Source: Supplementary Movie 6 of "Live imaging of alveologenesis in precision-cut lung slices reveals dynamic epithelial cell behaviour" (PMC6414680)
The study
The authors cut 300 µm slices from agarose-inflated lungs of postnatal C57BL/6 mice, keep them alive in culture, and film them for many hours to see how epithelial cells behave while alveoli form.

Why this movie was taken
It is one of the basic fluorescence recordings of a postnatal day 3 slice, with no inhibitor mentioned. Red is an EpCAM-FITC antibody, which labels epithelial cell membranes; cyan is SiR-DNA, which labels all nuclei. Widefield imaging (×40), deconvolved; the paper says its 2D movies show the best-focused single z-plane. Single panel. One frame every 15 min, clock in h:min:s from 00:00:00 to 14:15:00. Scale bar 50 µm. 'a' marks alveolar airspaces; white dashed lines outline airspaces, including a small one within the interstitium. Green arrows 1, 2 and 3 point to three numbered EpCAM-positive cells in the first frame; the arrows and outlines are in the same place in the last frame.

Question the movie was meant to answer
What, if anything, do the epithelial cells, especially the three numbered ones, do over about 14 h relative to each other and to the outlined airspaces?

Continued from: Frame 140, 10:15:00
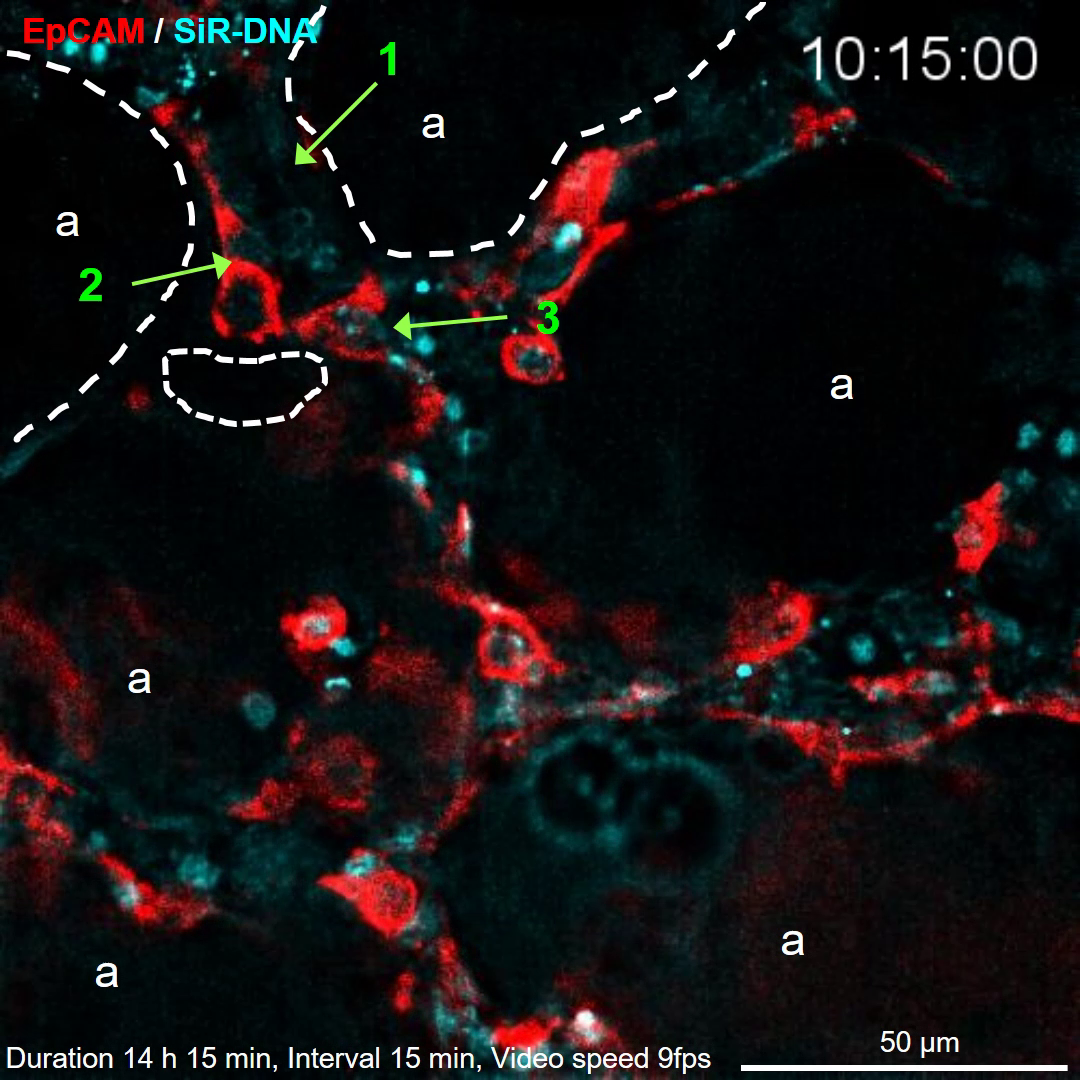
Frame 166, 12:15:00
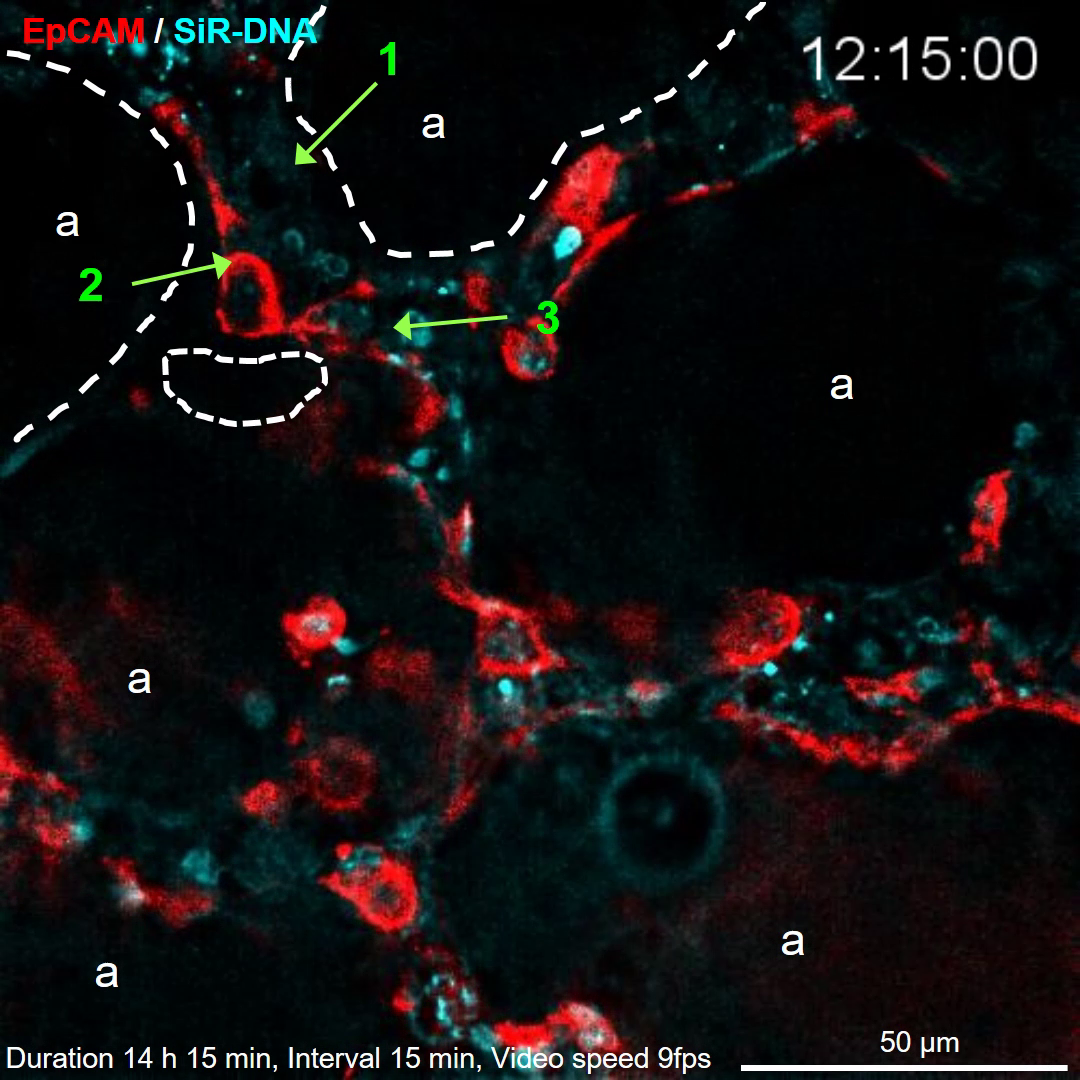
The rimmed body and cell 3 now keep their contact instead of cycling through it. The join looks tenuous around 10:30, but from 10:45 EpCAM-positive membrane links them in each view. By 12:15 the rim, slightly narrower but in place, continues into a thin strip beneath cell 3 toward the next epithelial cell down the wall. Cell 3's nucleus creeps about 2 µm toward the join while its membrane thins into two fine edges, mostly after 11:30. It may be stretching under tension toward its partner, or dropping out of focus. Adhesion may be stabilising, but a junction is still unproven. Position 1 has no recognisable cell.

In the thick wall bordering the largest airspace, an epithelial spur about 5 µm long is clear only at 10:15 and gone 15 min later, while the strip beside it thickens. A brief protrusion or epithelium crossing the focal plane could explain this.

Near the edge of the field, bright DNA specks become arranged from about 10:45 in a ring that widens to about 8 µm by 12:15. This suggests fragmented chromatin at the edge of a dying nucleus, or debris inside a phagocyte.

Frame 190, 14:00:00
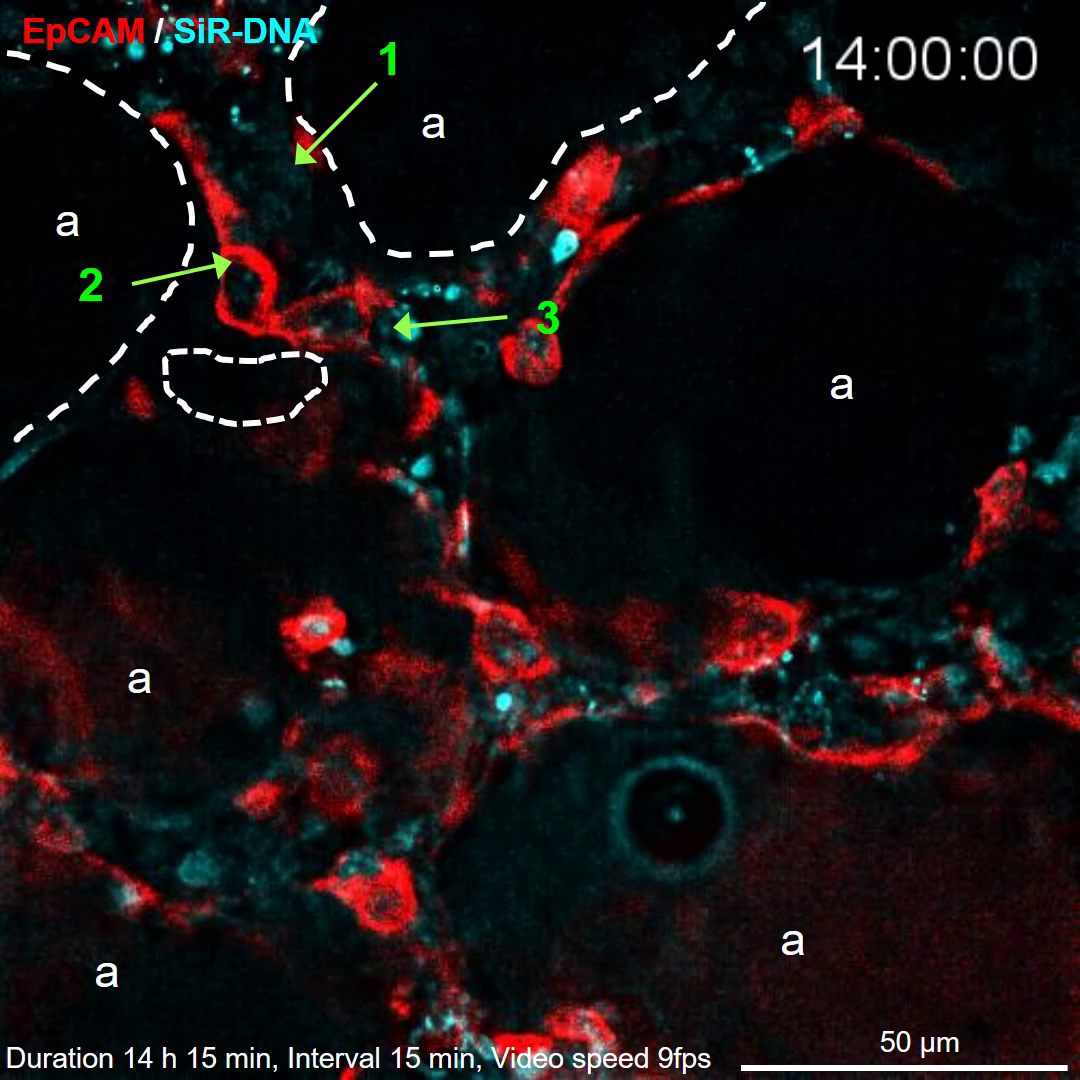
The rimmed body and cell 3 keep their contact and now look like direct neighbours along the small interstitial space. Their membranes meet in every view. From about 13:00 cell 3's two fine edges thicken and spread, and by 14:00 they enclose its grainy nucleus in a triangular EpCAM rim whose apex abuts the other body. The nucleus lies about 1 µm closer to the join than at 12:15. Cell 3 has probably regained cortical volume or come back into focus.

The other body narrows to a lens with a thicker rim, while its stalk up the wall broadens. Membrane may be redistributing along an adherent, tensed cell, though a focal change could contribute. The strip from cell 3 to the epithelial cell down the wall becomes patchy, so that link is less secure. A small EpCAM-positive patch appears at position 1 by 13:30; it lies on the airspace margin, so it is probably lining epithelium.

The DNA-speck ring keeps a faint outline, but its bright fragments gather on one side, consistent with chromatin debris shifting within a dying cell or phagocyte, or with a slight change of focus.

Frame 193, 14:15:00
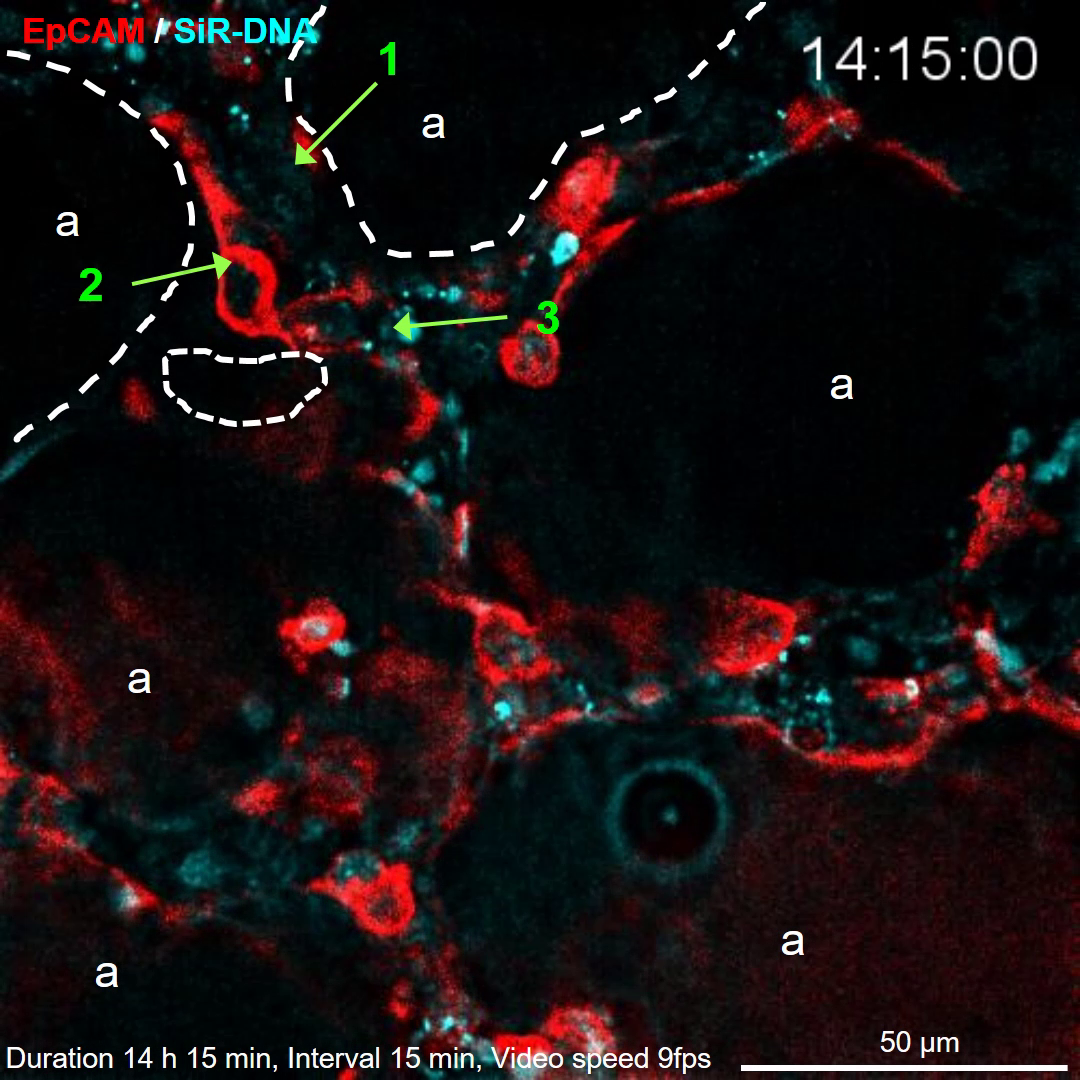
The rimmed body and cell 3 end the recording still in contact, the first holding its shape and cell 3 less settled. The lens keeps its thick rim and long stalk, and EpCAM-positive membrane at its lower tip runs into cell 3's near corner beside the small interstitial space. Cell 3's triangular rim thins and breaks up within 15 min while its nuclear signal stays put. This could be cortical remodelling, but a slight focal shift is as likely, so the full rim at 14:00 was not clearly a lasting recovery.

Over about 14 h the gap between the pair and cell 3 has been closed from both sides: cell 1's nucleus travelled about 11 µm by 6:30, processes from both partners met by 3:45, and cell 3's nucleus crept about 6 µm toward the join from 3:00 on. This supports active epithelial rearrangement, probably through actomyosin and adhesion. The separate fates of cells 1 and 2 inside the final body are unresolved. The small space remains dark, without visible division into new alveoli.

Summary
At postnatal day 3, walls between airspaces carry epithelium on both faces of an interstitial core. In this slice the epithelium behaves as a changing set of cells joined by adjustable contacts. Cells 1 and 2 begin as an elongated pair, separated from cell 3 by EpCAM-negative nuclei. By 2:00 cell 1 has left one airspace edge, and it rounds up near cell 2's starting place, with a tail, possibly cell 2, below it. A process from cell 3's side and this tail meet by 3:45 beside the small interstitial space. By 6:30 cell 1's nucleus has moved about 11 µm; net epithelial migration in similar slices averages about 2.5 µm over 13 h (PMC7658195). The body then hollows into a hook, the link breaks around 8:15 to 8:45, and a closed rim forms by 9:15. Contact persists from 10:45 to 14:15. Actin protrusion, actomyosin tension and adhesion could drive this sequence; none is labelled here.

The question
The movie answers this largely in favour of movement. The epithelial cells gather beside the small interstitial space: separate at 0:00, bridged at 4:45, weakly linked at 8:15, touching at 10:15, and in contact at 12:15 and 14:15. Both sides contribute: cell 1's body moves farthest, while cell 3 extends a process and its nucleus creeps about 6 µm toward the join. Whether all three cells cluster is not certain, because cell 2's nucleus is lost within the first hour, cell 1's after about 8:15, and the final rim holds no clear nucleus. The small space gains epithelial membrane along one edge. Tissue signal between it and the neighbouring outlined airspace fades, so widening cannot be excluded, but subdivision or connection is not shown. One plane cannot exclude tilting, focal drift or cells overlapping in depth.

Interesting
First, the final rim, about 9 by 13 µm outside, encloses a dark interior of roughly 5 by 10 µm without a clear nucleus, though cell 3's nucleus was still visible when the rim closed. Cells 1 and 2 might have hollowed around a tiny lumen, or one cell may be cut away from its nucleus. Confidence in a lumen is low; z-stacks with mosaic membrane labels and apical or junction markers would test it.

Second, an epithelial cell at the far lower edge of the largest airspace shifts about 12 µm along the wall. The thin strip linking it to a rounded neighbour at 2:45 is gone by 8:15. Released tension could contribute. I am moderately sure of the shift, not its cause; 3D tracking with laser cutting or myosin inhibition would help.

Third, the area of bright DNA signal falls more than fivefold over the first 8 h, and several nuclei become rings or clusters of specks. Death, phagocytosed debris, bleaching, focal drift or dye loss are possible, and SiR-DNA itself can trigger DNA damage responses in cultured human cells (PMC5962532). Confidence in death is low to moderate; caspase, macrophage and genetic nuclear reporters, with less-illuminated controls, would separate these.

